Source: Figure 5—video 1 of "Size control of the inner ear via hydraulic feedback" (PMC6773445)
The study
The authors image the otic vesicle, a closed, fluid-filled epithelium that becomes the inner ear, in living zebrafish embryos. They measure its cells, wall and lumen, puncture it with a needle, and use drugs to test what affects its size.

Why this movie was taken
It is part of the tests of ion transport. The embryo was soaked in ouabain (100 µM in the caption), an inhibitor of the Na+-K+-ATPase pump. The right vesicle was punctured before imaging; the left was not. The stated line carries membrane-citrine and nuclear H2B-tdTomato; only green is displayed, presumably the membrane label. Confocal; top panel is the transverse (XZ) view, bottom panel the XY view, with an otic vesicle on each side of the hindbrain. Coloured straight lines are overlays, probably marking the section planes. The clock runs from 30:00 to 33:45 (hours:minutes post-fertilization). The caption gives 5 min between frames. Scale bar 50 µm.

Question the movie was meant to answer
How do the punctured and unpunctured vesicles compare in size and shape over time in ouabain?

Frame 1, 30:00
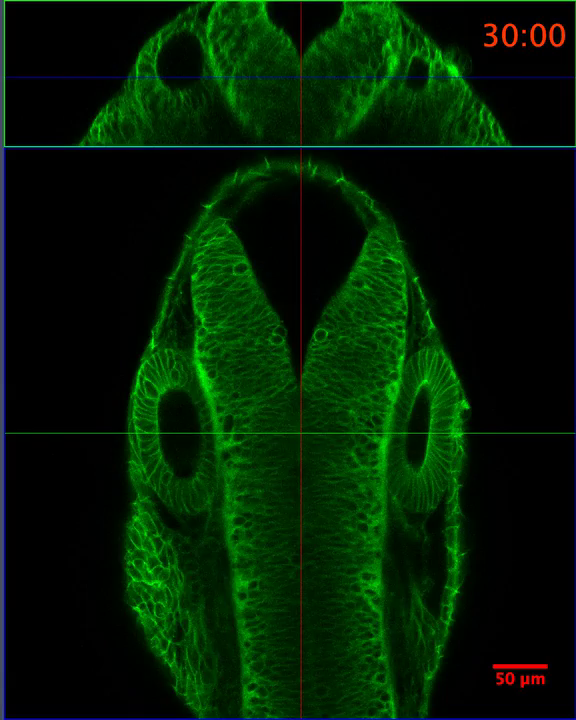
Each otic vesicle is a closed epithelial sac lying between the hindbrain and the skin. Its cells face a fluid-filled lumen with their apical ends, and tight junctions normally seal the wall. The Na+-K+-ATPase keeps sodium low and potassium high inside the cells, and these gradients power ion transport into the lumen. Water follows by osmosis, and the resulting pressure is thought to inflate the vesicle and stretch its wall. Puncture lets out fluid and pressure; ouabain then tests whether pump-driven secretion is needed to refill the punctured vesicle and to keep the intact one growing.

At 30 h, the unpunctured left vesicle holds a wide, open lumen, round in transverse section. The right lumen is narrower in XY and much smaller in transverse section, as expected after fluid loss. Its cells, outlined by the presumed membrane-citrine, stand tall and tightly packed around the slit, probably because the wall relaxed and thickened as the load came off. Ragged skin beside it may mark the needle's entry. The hindbrain epithelium looks orderly, and rounded cells near its ventricle are probably in mitosis, so the tissue is not grossly poisoned. One frame cannot show whether either vesicle is gaining or losing fluid.

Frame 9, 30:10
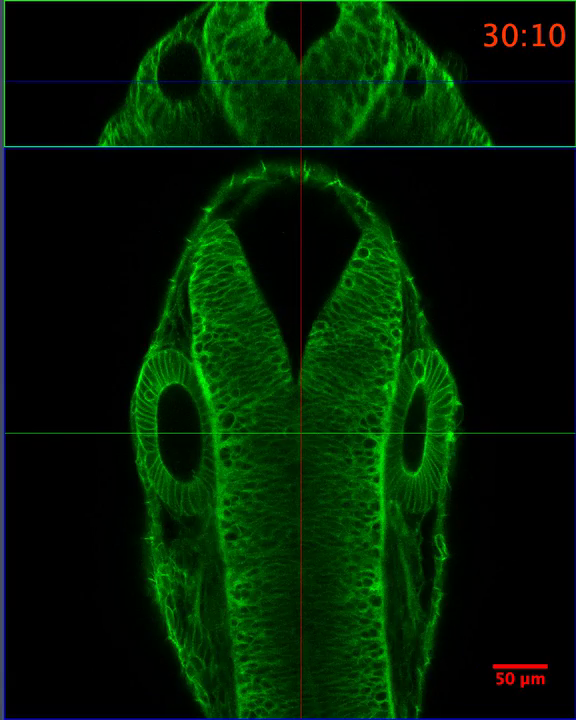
Neither vesicle has clearly gained or lost fluid in these ten minutes. The intact left lumen and the small punctured right one keep about the same transverse size and simply sit lower, so the embryo has shifted along the imaging axis. The XY view now cuts a more dorsal level of both vesicles, which can account for the slightly larger left outline and the different tissue behind it.

The punctured lumen stays narrow but open within tall, closely packed epithelium, so it neither refills nor collapses further. That fits secretion held down by ouabain, but does not establish it: even without drug, refilling after puncture is expected to take hours. Residual ion gradients could also persist briefly after the pump is blocked.

A rounded cell sits near the front end of the right lumen, probably in mitosis close to the apical surface, although the new plane may simply have revealed it. The epithelium remains orderly, with no visible cell loss.

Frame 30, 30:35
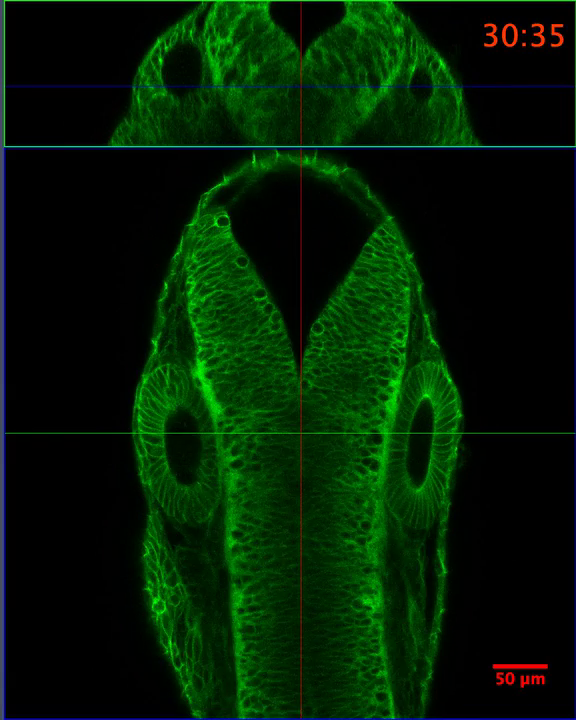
The intact left vesicle may already be losing a little fluid under ouabain. Its transverse section narrows from about 41 to 36 µm while its height falls only from about 54 to 50 µm. Part of this comes from the cut, which slips forward from the vesicle's middle to about a third of the way back as the embryo drifts. But the narrowing had begun by 30:20, when the cut had moved much less. If blocked secretion no longer matches leakage, the lumen would shrink slowly in this way. The XY view exaggerates it: that plane now passes near the floor of the left lumen, where the cavity tapers and the wall is sliced obliquely.

The punctured right lumen looks slightly longer and wider in XY but remains about as small in transverse section, so it has not clearly refilled. Its tall cells form an unbroken ring around the cavity, so a gross open wound is unlikely at this level, though a small leak could go unseen.

Rounded cells, probably mitotic, line the hindbrain ventricle. The rounded cell in the right vesicle is gone from view; whether it divided or left the plane is unclear.

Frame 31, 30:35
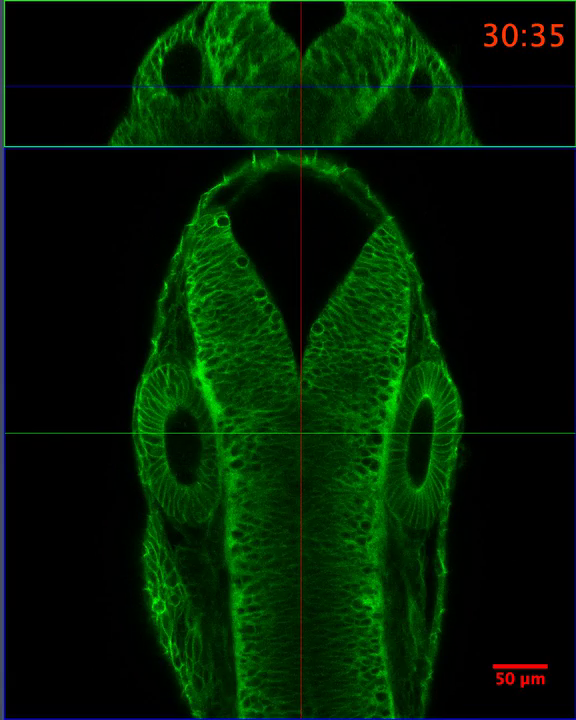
Neither vesicle has changed, because the clock still reads 30:35 and every cell outline is the same. This is the same time point shown again, so the steady lumens say nothing new about secretion, leakage or ouabain's effect.

Rounded cells along the hindbrain ventricle suggest that cells have entered mitosis, but without seeing them divide, we cannot say that division continues in ouabain.

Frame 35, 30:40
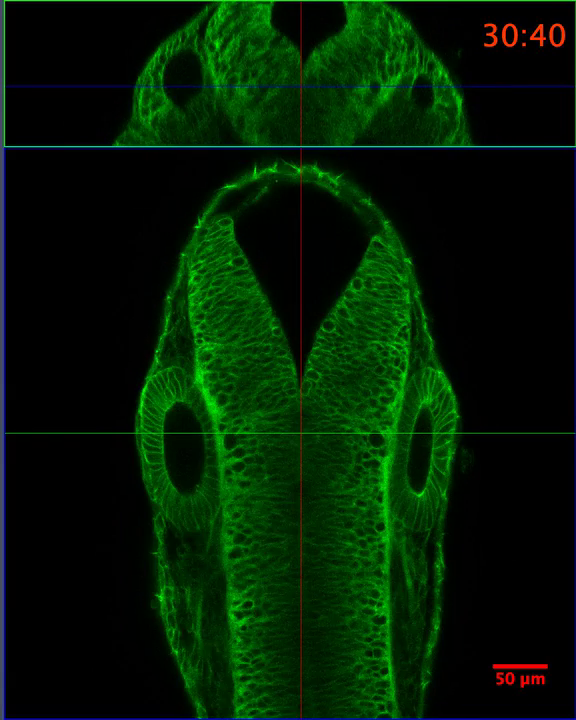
Neither vesicle clearly gains or loses fluid in these five minutes. The left lumen looks larger in XY, but its transverse section keeps its size and sits lower, so the XY plane now passes well above its floor and nearer its widest part. Much of the apparent shrinkage at 30:35 therefore came from the cut. It does not rule out early deflation: this lumen, now about 82 µm long and 37 µm wide, is still smaller than the roughly 91 by 39 µm seen at a similar height at 30:15. That fits a small early loss as ouabain cuts secretion, though one embryo's drift makes it tentative.

The punctured right vesicle moves with it and stays a narrow slit within tall cells, still small in transverse section. It has not begun to refill, though it is too early to blame pump block rather than normally slow recovery.

The hindbrain keeps its packed, elongated cells. Fewer rounded cells line its ventricle, but with the plane changed this cannot be read as completed or arrested mitosis.

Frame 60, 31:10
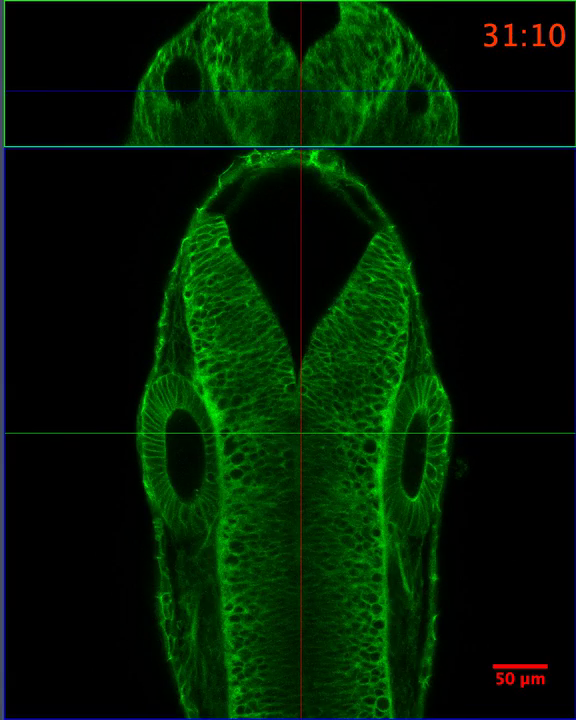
The punctured right vesicle still has not refilled, while the intact left one may be losing fluid. The right lumen keeps nearly the same narrow length and width in XY and stays small in transverse section, within a continuous ring of tall cells. It has now gone seventy minutes of imaging without clear recovery. In an untreated punctured embryo filmed for the same study, though three hours younger, the lumen had clearly enlarged by then, so blocked pump-driven secretion becomes more likely than a normal delay.

The left lumen changes little in XY, yet becomes shorter from top to bottom in transverse section over several time points. If ouabain is running down the ion gradients, secretion could fall below leakage and let the lumen shrink slowly. However, the vesicles have also slid backward, so the transverse cut now lies farther forward, where the cavity may taper. Deflation in this half hour remains tentative.

Rounded, probably mitotic cells appear and disappear along the hindbrain ventricle, but with the drift none can be followed through division. The neuroepithelium remains intact.

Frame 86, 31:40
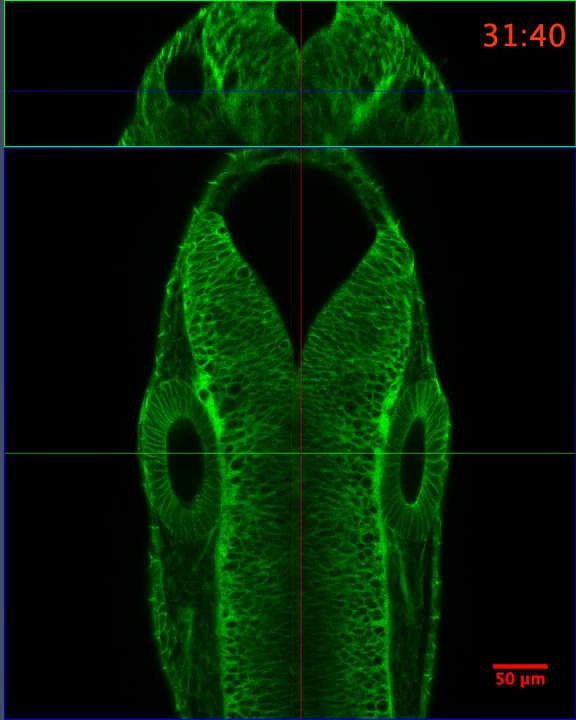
The punctured right vesicle still has not refilled, and the intact left one has narrowed since the start. The transverse cut has been moved back, nearer the middle of both vesicles. There the left lumen is about 50 µm tall, taller than at 31:10, so most of that apparent loss of height came from cutting near the vesicle's front. But it is only about 35 µm wide, compared with about 38 µm at an equally central cut at 30:20. A slow net loss, with leakage slightly ahead of blocked secretion, would explain this better than drift alone.

The right lumen remains a narrow slit in XY and small in transverse section, ringed by tall, unbroken epithelium. After a hundred minutes an untreated punctured vesicle filmed for the same study had visibly reopened, so slow normal refilling is a weaker explanation, though that embryo was younger.

A matched pair of large round profiles has entered the transverse view of the hindbrain; their size and position between the ears suggest Mauthner neurons, though the membrane label cannot identify them. Rounded, probably mitotic cells again appear beside the ventricle, but no division can be followed.

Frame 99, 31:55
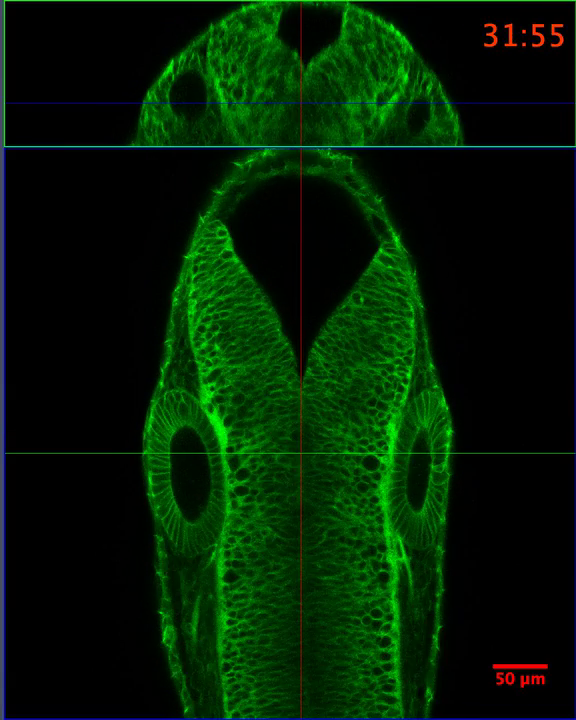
Neither vesicle shows a net gain or loss of fluid. The left lumen lengthens slightly in XY but becomes a little shorter and narrower in transverse section, opposite changes that are better explained by tissue drift than by secretion. The embryo has slid backward and sunk, so the transverse cut lies farther forward and the XY plane passes slightly more dorsally, nearer the lumen's middle. The punctured right lumen keeps its narrow width within tall, unbroken epithelium, still without clear refilling, as expected if ouabain limits ion-driven water entry.

Small rounded profiles now interrupt the columnar cells in the right vesicle's lateral wall; these may be cells rounding for mitosis or just divided, but no division can be followed.

A large round cell now appears in XY on each side of the hindbrain, level with the vesicles, as the suspected Mauthner profiles leave the transverse view. They are plausibly the same pair, which strengthens that identification without proving it.

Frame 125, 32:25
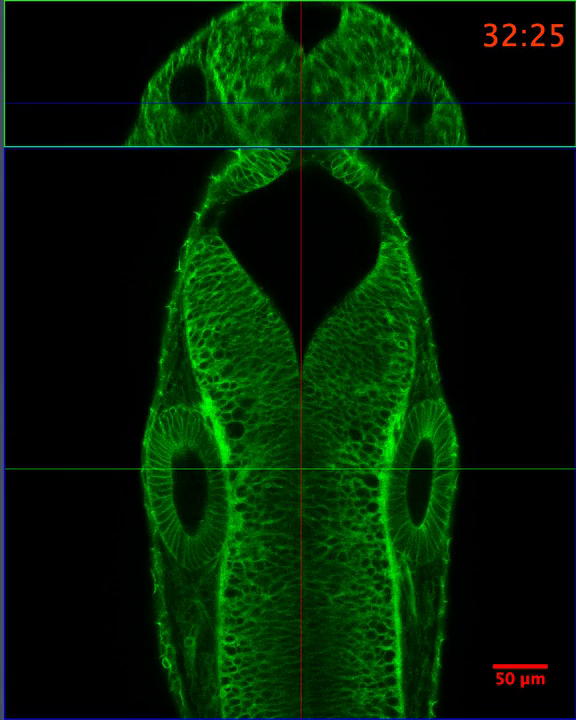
The punctured right vesicle still shows no clear refilling, almost two and a half hours into imaging. As the embryo rises, the XY plane cuts farther from the right lumen's roof, where a recovering cavity should look wider. It stays a slit of almost unchanged width within tall cells, and is no bigger in transverse section. Untreated vesicles would probably be recovering by now, so this increasingly fits pump block starving secretion of its ion gradients, though no untreated control is shown here.

The intact left vesicle keeps its fluid. Its lumen shrinks in XY only because the plane nears its floor; its transverse height is about the same. It neither grows nor deflates, as if secretion and leakage both run low. The same deeper cut probably reveals the thick neuroepithelium at the front of the ventricle.

Large round cells now lie farther forward beside the vesicles, so treating the earlier profiles as one Mauthner pair was too confident; other reticulospinal neurons are possible.

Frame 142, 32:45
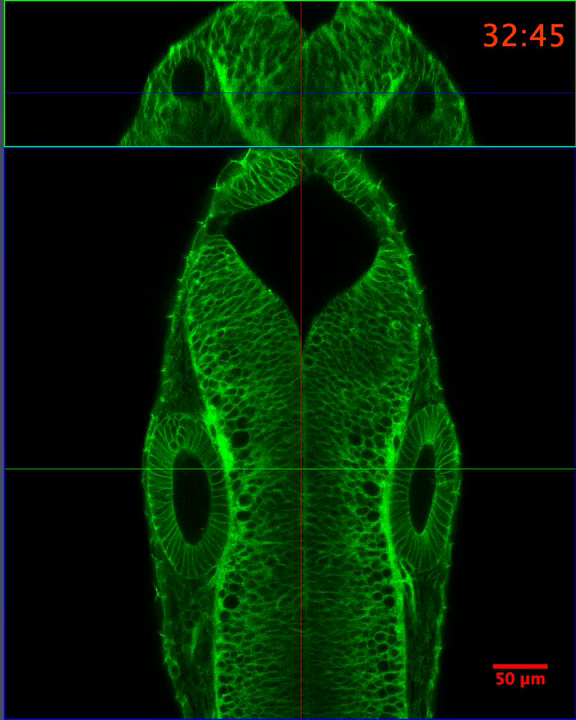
The punctured right vesicle still shows no net refilling after two and three quarter hours in ouabain. Its lumen keeps its length and width in XY, and its transverse section holds nearly steady at every time point, so there is no sign of secretion into it. The intact left lumen looks slightly longer in XY, while its transverse section shrinks from about 46 by 33 to 39 by 30 µm. The tissue is sliding backward, and that cut now grazes the front eighth of the lumen, so this drop is not evidence of a rapid leak.

The brain ventricle becomes about 15% shorter in XY as thick neuroepithelium closes around its front. A deeper cut as the embryo rises probably explains this. Brain ventricle inflation also depends on the Na+-K+-ATPase in zebrafish [PMC5765195], so some fluid loss is possible, but these sections cannot separate the two.

More large round cells appear at intervals along both sides of the hindbrain, which better fits a segmental series of reticulospinal neurons than one Mauthner pair. Small rounded cells in the left vesicle's front wall may be dividing or obliquely cut.

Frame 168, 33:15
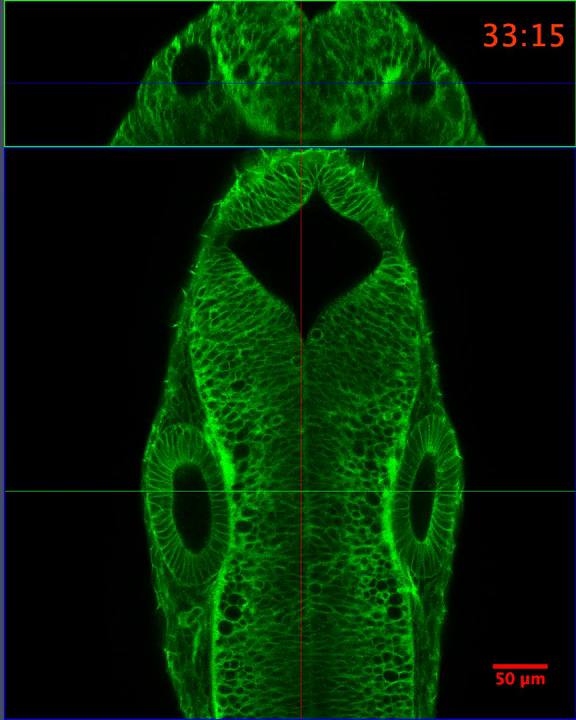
The punctured right vesicle still has not refilled after more than three hours in ouabain, and the intact left one shows no further change that drift cannot explain. In XY the right lumen keeps the same length and width, and the left changes little. The left looks larger in transverse section only at 33:15, when the cut itself has moved back toward the middle of the vesicles, so the enlargement is not a sudden burst of secretion. The right section hardly changes with the same move. This more central cut also gives a fairer comparison: the right lumen remains clearly smaller, about 31 by 20 µm against 46 by 33 µm, and ringed by tall cells. A blocked pump, leaving secretion without its ion gradients, remains the likely reason.

The brain ventricle shortens in XY as its front walls meet at the midline. A changing cut can explain this, though reduced fluid secretion there is possible too.

Rounded cells beside the ventricle come and go, so entry into mitosis probably continues, but no division can be followed.

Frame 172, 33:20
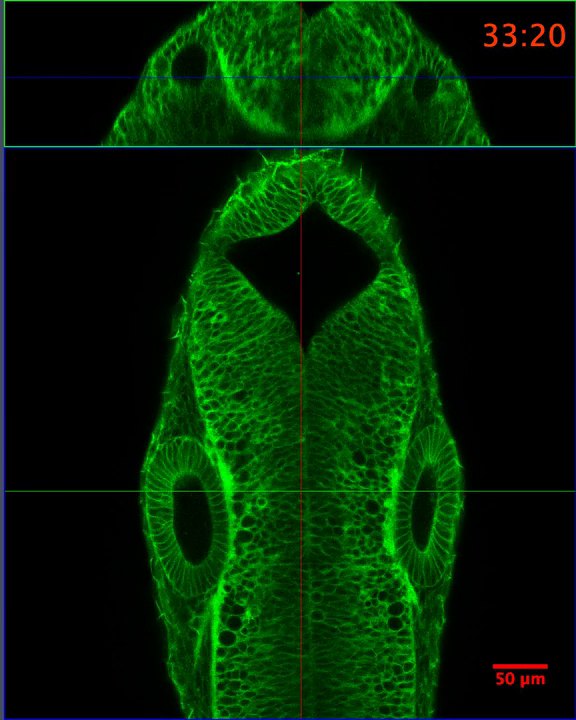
Neither vesicle gains or loses measurable fluid in these five minutes. Both lumens keep almost the same length and width in XY, and the punctured right one stays a slit inside tall, unbroken epithelium. The left shrinks in transverse section, from about 46 to 38 µm tall, but the embryo has slid backward, so that cut now lies farther forward, where the cavity tapers. The right section stays about the same size, probably because a long slit tapers less there. Leakage fast enough to drain the left would also have narrowed its XY lumen. The balance therefore looks static over this interval, as expected if ouabain leaves too little ion-driven secretion to refill the right vesicle or expand the left.

The brain ventricle moves back with the tissue but keeps its width and nearly its length, so there is no sign of rapid fluid loss there. The rounded cell at its hind tip is gone, with no daughter pair visible, so it may have divided or left the plane.

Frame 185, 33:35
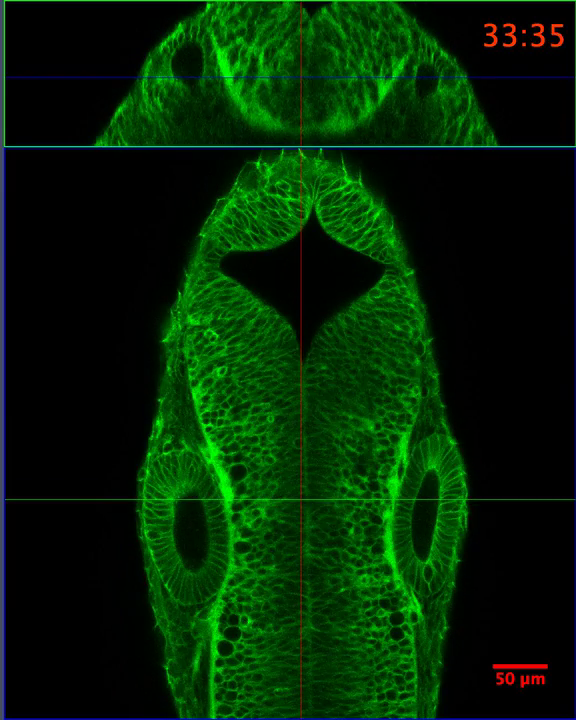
The punctured right vesicle still has not refilled after more than three and a half hours of imaging in ouabain, and the intact left one shows no sure loss over these fifteen minutes. The right lumen stays a slit of nearly the same length and width in XY. The left lumen becomes slightly shorter and narrower there, but keeps about the same height in transverse section, so a cut nearer its floor explains this better than leakage. Blocked ion-driven secretion remains the likely cause of the standstill.

A large, rounded cell now sits against the rear end of the right lumen. It is probably in mitosis, since epithelial cells typically round up apically to divide, but a shifted plane could have revealed it and no division is seen.

The brain ventricle's front walls bulge inward and meet along a longer midline seam, while its side corners spread farther apart. Simple draining would not readily widen it, so this favours a deeper cut over the fluid loss I earlier left open.

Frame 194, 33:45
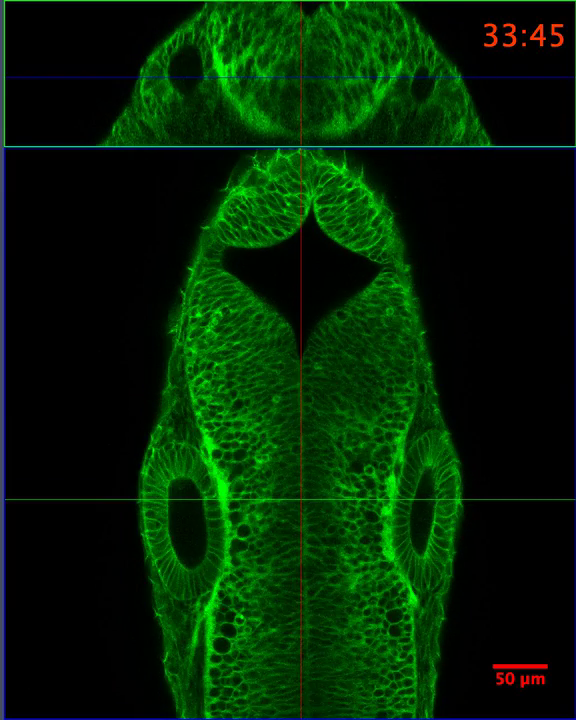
By the end of the movie, the punctured right vesicle still has not caught up with its intact neighbour. Its lumen remains a slit of nearly the same length and width in XY, and its transverse outline is still small, ringed by tall cells. The left lumen looks longer and wider than ten minutes ago, but the tissue has sunk slightly and the cut now lies nearer its middle, so this is not growth. Even here it measures about 82 by 33 µm, against about 92 by 39 µm at an equally central cut at 30:15, and its lateral wall has thickened from roughly 18 to 24 µm. The intact vesicle has therefore probably lost some fluid and relaxed.

Ouabain probably leaves too little pump-driven ion gradient to draw water in, which would explain both the failed refilling and the slow loss on the left, though persistent leakage or broader drug toxicity could contribute and no untreated embryo is shown.

The rounded cell behind the right lumen disappeared by 33:40 without visible daughters; it may have divided or left the plane. The epithelia stay orderly, arguing against gross tissue breakdown.

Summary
Each otic vesicle is a sealed epithelial sac. Its Na+-K+-ATPase maintains ion gradients that are thought to draw water into the lumen, building pressure that stretches the wall. At 30:00 the intact left lumen is wide, while the punctured right one is a slit within tall, closely packed cells. The right lumen stays a slit at 30:35, 31:55, 33:15 and 33:45, about 65–80 µm long and 16–22 µm wide in XY, with no clear refilling.

The left lumen stays open but does not grow. Many of its apparent size changes come from drifting or repositioned section planes, yet equally central cuts show a real trend: about 92 by 39 µm at 30:15 and 82 by 33 µm at 33:45, with a thicker lateral wall. Most of the narrowing comes early, within the first hour or so. It has probably lost some fluid and relaxed. Ouabain probably starves secretion of its gradients. The epithelia remain continuous, arguing against gross breakdown, but subtle leakage or toxicity is not excluded.

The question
In ouabain, the punctured vesicle stays smaller and more slit-like than its unpunctured neighbour for the whole 3 h 45 min. In XY the right lumen is somewhat shorter than the left (about 71 against 83 µm at 30:00, 75 against 82 µm at 33:45) but only about half as wide at both times. The 30:00 and 33:15 frames give a fair transverse comparison: the left falls from about 53 by 42 to 46 by 33 µm, part of it from a less central cut, while the right stays near 30 by 20 µm. The gap narrows mainly because the intact vesicle shrinks.

An untreated punctured embryo filmed for the same study behaves differently: its punctured lumen has clearly reopened within about 75 minutes and matches its neighbour after about five and a half hours, while the intact lumen's XY area more than doubles. That supports a drug effect on both refilling and growth. But that movie starts at 27:00, and neither the embryos nor the wounds are matched, so one embryo each cannot settle the amount.

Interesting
1. The punctured lumen is narrow from side to side but keeps most of the intact length. The wall may resist shortening along the head-tail axis, or the brain and skin may press it flat. The shape difference is fairly certain, its cause a guess. Test: image before and after puncture in 3D, then soften the wall or cut neighbouring tissue.

2. Round cell profiles become more numerous along both sides of the hindbrain, most of all after 32:45, and a few are large. The large ones may be reticulospinal neurons, but pump block can also swell cells osmotically, and a deeper plane may simply reveal them. Confidence is low. Test: label these neurons and track cell volumes with and without ouabain.

3. The hindbrain narrows between the vesicles and bulges behind them by 33:15, on both sides despite their unequal filling. Vesicle pressure alone is therefore an unlikely cause; normal shaping or a changed plane could explain it. Confidence is moderate for the shape, low for its development. Test: reslice drift-corrected stacks and compare embryos with both vesicles punctured.

